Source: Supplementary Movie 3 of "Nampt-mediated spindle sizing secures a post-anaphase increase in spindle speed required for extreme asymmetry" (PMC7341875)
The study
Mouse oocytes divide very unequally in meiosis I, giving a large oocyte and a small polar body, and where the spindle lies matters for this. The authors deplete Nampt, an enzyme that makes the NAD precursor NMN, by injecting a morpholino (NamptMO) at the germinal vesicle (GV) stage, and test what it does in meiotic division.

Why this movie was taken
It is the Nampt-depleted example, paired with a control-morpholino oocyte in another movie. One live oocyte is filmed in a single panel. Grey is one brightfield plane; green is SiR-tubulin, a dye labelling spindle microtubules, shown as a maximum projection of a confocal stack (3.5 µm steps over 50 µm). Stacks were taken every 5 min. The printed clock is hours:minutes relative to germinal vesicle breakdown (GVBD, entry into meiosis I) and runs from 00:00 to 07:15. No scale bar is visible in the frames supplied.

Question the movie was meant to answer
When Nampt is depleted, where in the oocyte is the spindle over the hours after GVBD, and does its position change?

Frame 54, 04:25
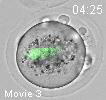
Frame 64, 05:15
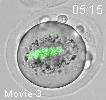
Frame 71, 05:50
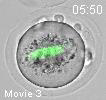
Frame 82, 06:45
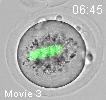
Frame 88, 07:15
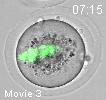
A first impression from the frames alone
A late, fast run to the cortex after hours of failed attempts, followed by sudden lengthening and a two-lobed outline. Seen: from 06:55 the whole band moves beyond the granules and its tip is at or nearly at the membrane by 07:15. At 07:15 the band is longer, and a broad leading lobe and a slightly offset trailing lobe meet at a shallow step. Established (as cited in the notes, PMC6168559): cytoplasmic F-actin rises shortly before anaphase and can move the spindle after anaphase starts. Inference: a cell-cycle-timed transport mechanism may survive Nampt loss while the earlier migration pathway fails, so the oocyte rescues position at the last moment. The movie stops before this can be judged.

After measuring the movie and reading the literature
Spindle lurches to cell edge before anaphase
In one mouse egg cell short of Nampt, the spindle drifted back towards the centre for about an hour and later travelled about 8 µm towards the cell edge in 20 minutes; in the next 5-minute frame it began anaphase, which explains why it then lengthened and looked two-lobed.

What cannot be tested comes first: no movie follows a second Nampt-depleted oocyte through the last hour before anaphase, and this one carries no actin or chromosome label. The late run is therefore one event in one cell, and its cause is inferred.

In mouse oocytes the meiotic spindle migrates from the centre to the cortex and is pushed into it as anaphase starts. The first reader saw a Nampt-depleted spindle run to the cortex at the end of the movie, then lengthen and become two-lobed, and proposed a cell-cycle-timed rescue of failed migration.

The movement is real. Relative to the cell centre the spindle moved 7.5 px outward between 06:50 and 07:10, about 8 µm, against noise of 0.43 px. A threshold-free centroid gives 7.2 px. Both poles moved together, length and total green stayed flat, and the granules stayed still. It followed an 8.7 px retreat between 04:45 and 05:45. It was the largest 20-min move, but not in a class apart: moves of about 6 px occurred before 04:10, when the dim spindle was noisier to track.

The lengthening is separate and ordinary. Only at 07:15 did the spindle grow 14%, its poles separate and a central dip appear. The paper prints this oocyte at 07:15 as anaphase onset, with a dark midzone, and the growth fits its average curve. Three of five other movies show the same shape change clearly.

A rescue from Nampt loss is not supported. Group migration curves match controls, and two other depleted oocytes entered anaphase with the tip 0.21-0.30 radii from the cortex.

The cell-cycle idea fits the timing better. The run began 25 min before anaphase; F-actin in depleted oocytes steepens about 20 min before, as in the same group's earlier paper, the nearest known work (PMC6168559). Mean depleted-spindle speed also edges up. Against this, the authors describe pre-anaphase speed as constant, and earlier excursions happened without that actin rise. Arp2/3-driven fast migration near the cortex (PMC6959240) and random wandering remain rivals.

What is left as new is modest: hourly averages and three printed frames hide a retreat and a late lurch in the authors' own example oocyte.

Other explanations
1. Classical fast second phase: near the cortex chromatin activates Arp2/3 and streaming pushes the spindle rapidly outward (PMC6959240). For: direction, faster near the cortex. Against: a closer approach at 04:45 (8.3 px) did not trigger it; no granule streaming resolved. About 25%.
2. Random wandering of a loosely held spindle. For: 8.7 px retreat, early 6 px moves. Against: four consecutive outward steps, largest in the record, noise 0.43 px. About 15%.
3. Anaphase already under way during the run, i.e. ordinary post-anaphase migration. For: no chromosome label, 5-min sampling. Against: no lengthening or dip through 07:10; the authors date onset to 07:15. About 7%.
4. Artefact of projection, rotation in depth, drift or threshold. Against: constant length, summed green and granules. Depth motion cannot be measured in a maximum projection. About 3%.
5. Nampt loss disables early migration and a late pathway rescues it (first reader). Against: group migration curves match controls (Fig. 2f, g), and most spindles reach the cortex by anaphase. Under 5% as a general effect.

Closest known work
PMC6168559 (opened), nearest: falling Cdk1 drives F-actin, steep from 20-30 min before anaphase, and about 8-9 µm of migration after anaphase onset that can fully compensate for failed earlier migration. Same: timing of actin, size, direction. Left as new: the bulk of this movement precedes visible anaphase, in one Nampt-depleted oocyte, after a retreat.
PMC7341875 (source, opened): dates anaphase to 07:15 and gives averages; does not describe this oocyte's retreat and run.
PMC6959240 (opened): slow FMN2 phase then fast Arp2/3 phase near the cortex. Same: slow then fast. Differs: not tied to anaphase timing.
PMC8077531 (opened): states the mouse MI spindle does not oscillate and migrates straight to the nearest cortex. Differs: this projected path goes out, back and out.

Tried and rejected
Stage drift and in-plane cell rotation (granules static). Threshold and brightening effects (five thresholds and a threshold-free centroid). Lengthening as an unexplained event (anaphase onset in the authors' figure). The 'shallow step' between lobes: lateral offsets of about half a pixel or less, not separable from chroma-block compression. Movie 6 lengths after frame 1 discarded because the red/yellow merge breaks the green mask. The control noise is higher (0.58 px), so the control comparison is rough. Searches for a published rapid late pre-anaphase run found nothing closer than PMC6168559; the search covers only open papers.

